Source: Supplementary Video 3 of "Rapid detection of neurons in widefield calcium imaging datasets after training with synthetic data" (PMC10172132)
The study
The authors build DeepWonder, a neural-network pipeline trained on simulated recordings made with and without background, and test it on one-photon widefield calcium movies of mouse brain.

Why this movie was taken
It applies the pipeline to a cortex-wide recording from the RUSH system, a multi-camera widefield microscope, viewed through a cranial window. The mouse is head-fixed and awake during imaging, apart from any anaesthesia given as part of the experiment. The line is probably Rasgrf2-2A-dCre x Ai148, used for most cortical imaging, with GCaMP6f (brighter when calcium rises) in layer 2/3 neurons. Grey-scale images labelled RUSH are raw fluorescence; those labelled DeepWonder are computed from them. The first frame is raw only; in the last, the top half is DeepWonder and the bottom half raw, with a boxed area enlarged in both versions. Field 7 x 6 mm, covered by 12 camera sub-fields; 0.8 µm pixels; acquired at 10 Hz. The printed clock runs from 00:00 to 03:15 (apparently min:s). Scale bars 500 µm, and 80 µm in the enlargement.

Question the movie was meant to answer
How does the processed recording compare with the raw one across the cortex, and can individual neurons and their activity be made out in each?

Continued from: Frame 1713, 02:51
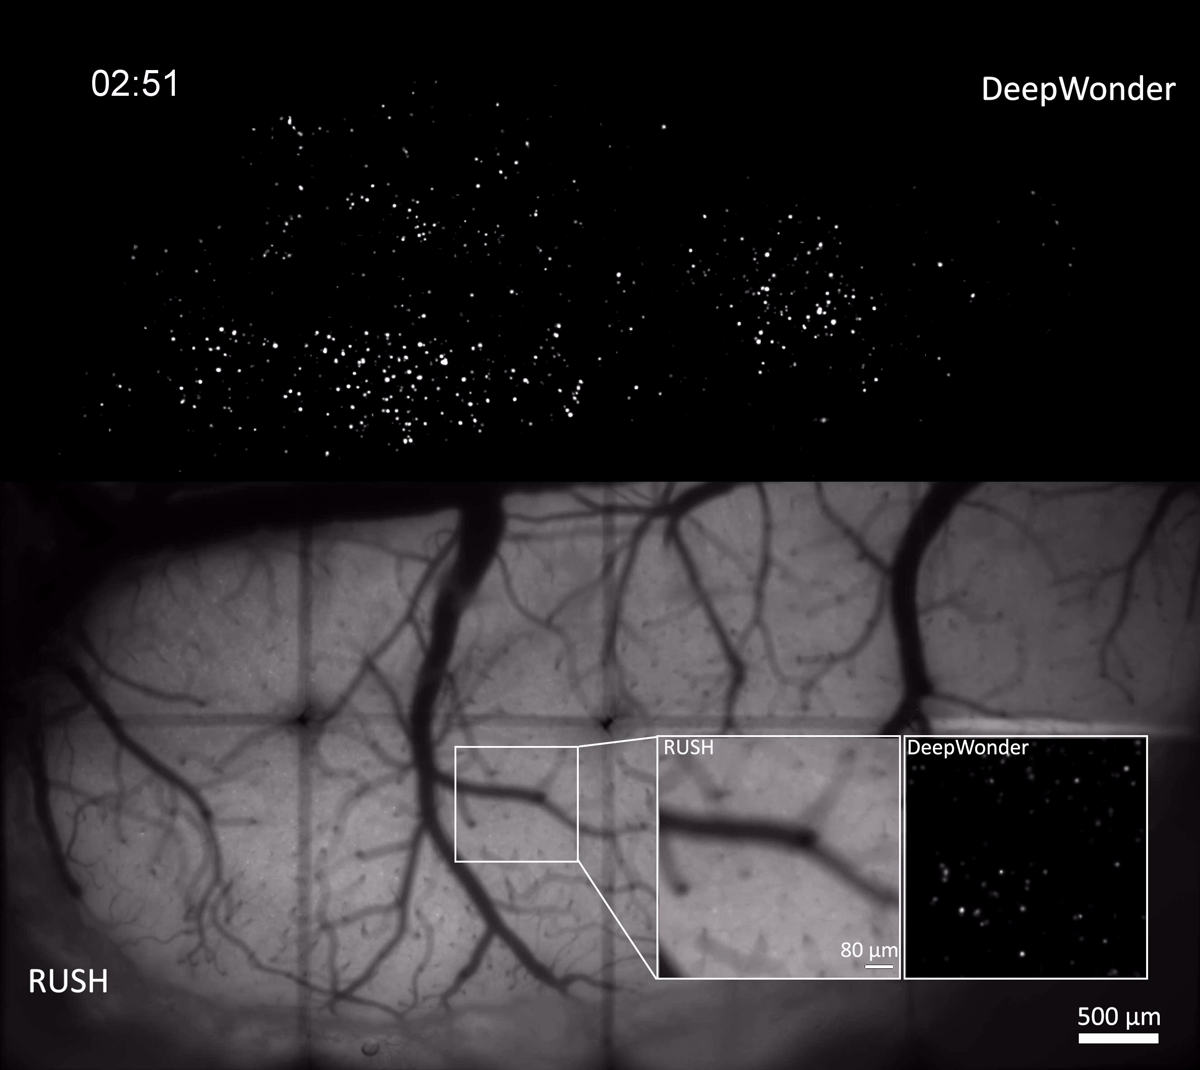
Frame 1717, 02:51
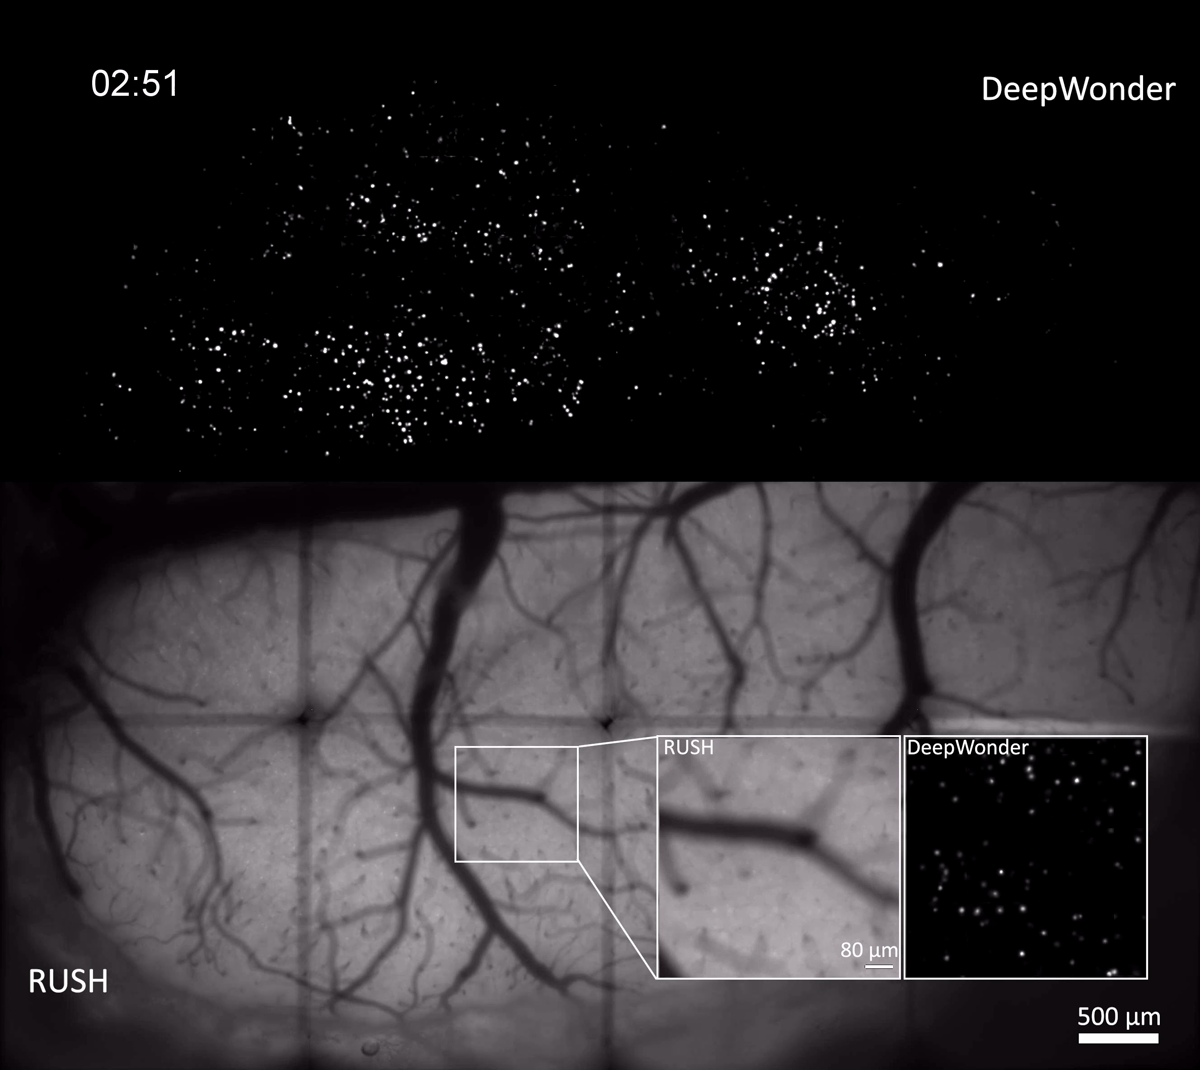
Layer 2/3 neurons in both hemispheres probably raise their calcium together in less than half a second, ending the quiet spell just before. In the less crowded hemisphere, the lateral field roughly doubles its brightness, especially in the half toward the thick vein, the group beyond that vein fills out around its bright core, and even the sinus-side field gains about a quarter more bright somata. In the opposite hemisphere's enlargement, cells above the vein and at the far margin below it brighten, while some that led below it dim, so the number of bright cells nearly doubles and the members change.

The raw tissue of that hemisphere brightens at the same moment, by about 4–6% in the fields measured. This agreement between raw glow and processed somata makes a shift in the computation a poor explanation, although a faint straight line across the lateral field is probably a processing residue. The step is too quick for a change in blood volume, so it probably reports spiking in many neurons and calcium in their neuropil. A brief shared input or a change in arousal could recruit both sides this quickly; similar bilateral fluctuations occur in awake mice (PMC6510533).

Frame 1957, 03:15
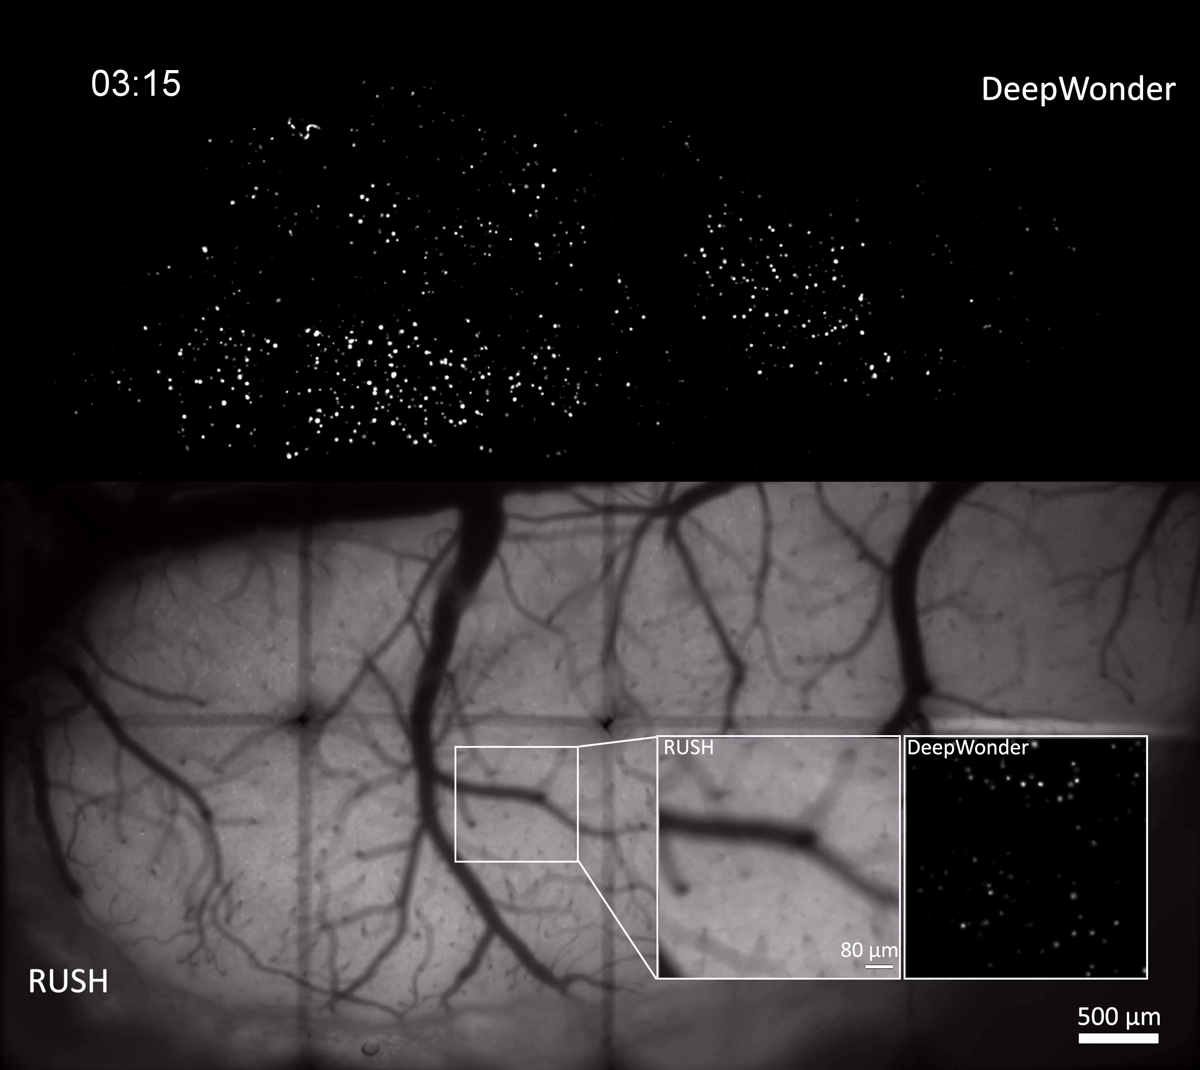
Layer 2/3 neurons on both sides fall back from the surge at 02:51, and those beside the sinus in the less crowded hemisphere then probably go through repeated bouts of firing. Around 02:55, a compact group at the end of this field away from the thick vein brightens, then loses prominence. The whole field weakens by 03:03, refills around 03:07–03:08 and then sinks to the lowest level of the recording near 03:13, when the lateral field and the group beyond the thick vein are also nearly at their faintest. Within the last 2–3 s the sinus-side field recovers to about twice that brightness and the group beyond the vein more than doubles, with scattered somata in place of its former bright core, so different members probably carry the activity. The lateral field hardly recovers.

In the opposite hemisphere's enlargement, somata below the vein peak near 03:03, just as these fields are weak, while cells above it lead at 03:15. The two sides therefore do not follow one fixed rhythm. Yet the final recovery has a raw counterpart: that hemisphere's glow rises by about 3–4% between 03:13 and 03:15, which argues against a purely computational change. A wavy streak far longer than a soma returns at the lateral margin near 03:13 and stays, perhaps from a neurite or vessel movement.

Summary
Spiking in layer 2/3 neurons lets calcium in, which brightens GCaMP6f in their somata, and clearance then dims them. In raw form, these signals are mostly buried under glow that probably comes from neuropil, out-of-focus cells and scatter, leaving faint specks among intact vessels (00:00). As processing spread across the cortex (00:15–00:22), over 1,500 soma-like spots were uncovered in a single view, not recruited. Their crowded fields kept their places, with empty bands along the sinus and large veins, where blood probably absorbs the light.

Within the fields, the brightest cells changed constantly: after about a second, roughly a third had lost most of their brightness while others replaced them. In the enlargement, transients rose within about half a second and fell to half about a second later, as GCaMP6f should. On top of this turnover, both hemispheres rose together at about 00:31, 00:39–00:40, 01:56, 02:23 and 02:51. From 00:39 on, raw glow that was in view rose at the same moments, by about 3–6%. Activity in the hemisphere still processed persisted best beside the sinus, while the lateral field, the group beyond the thick vein and the enlarged region faded by about half or more from about 00:50 to 03:15.

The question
Largely answered for the comparison, partly for the neurons. To the eye, the raw recording shows vessels and glow clearly, individual neurons at most as faint specks, and little of their activity. The processed recording separates soma-like spots across both hemispheres (00:21, 00:40). The signals are nevertheless present in the raw light: in the paired enlargements, nearly all of about 200 processed spots vary with raw brightness at the same place (median correlation about 0.7), and a strong transient adds only about 3% to the local raw brightness. The glow itself also changes by a few percent with population activity. Spots that keep their places, brighten quickly and fade support real neuronal transients. Because the processed recording is computed from the raw one, this agreement is not independent proof that each spot is one neuron. A companion video sets other recordings beside two-photon images, where many processed spots resemble somata seen there, but this movie has no such reference. It cannot show how many neurons are missed under vessels and in the cell-poor margins.

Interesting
1. The sinus-side field lost only about a tenth of its brightness from about 00:50 to the end, whereas the lateral field lost nearly half and the group beyond the thick vein and the enlargement more than half. The raw glow fell by only about 2%, so uniform bleaching is unlikely; a change in behavioural state that affects areas differently, or uneven focus drift, could explain it. Confident of the change, unsure of the cause. Test: register the areas to an atlas, record movement and pupil, and use a calcium-insensitive reference.

2. The two hemispheres are coupled, and not evenly. The enlarged cells vary most closely with the lateral field near their mirror position across the midline (correlation about 0.4, above time-shifted controls even without the three late surges), but not with the sinus-side field, which at 02:23 peaked nearly a second after the lateral one. Callosal links between matching areas could do this; correlations between such areas are known and weaken during whisking (PMC8253780). Shared thalamic or arousal input is the alternative. Moderate confidence in the coupling, low in the route. Test: confirm with two-photon imaging in both hemispheres, record behaviour, then silence callosal input.

3. A curved streak recurs at the lateral margin (00:44, 03:13–03:15), near a vessel in the raw frame at 00:00. Vessel movement or diameter change seems likelier than a neurite, with low to moderate confidence. Test: compare it with raw vessel diameter and motion, and label the plasma.

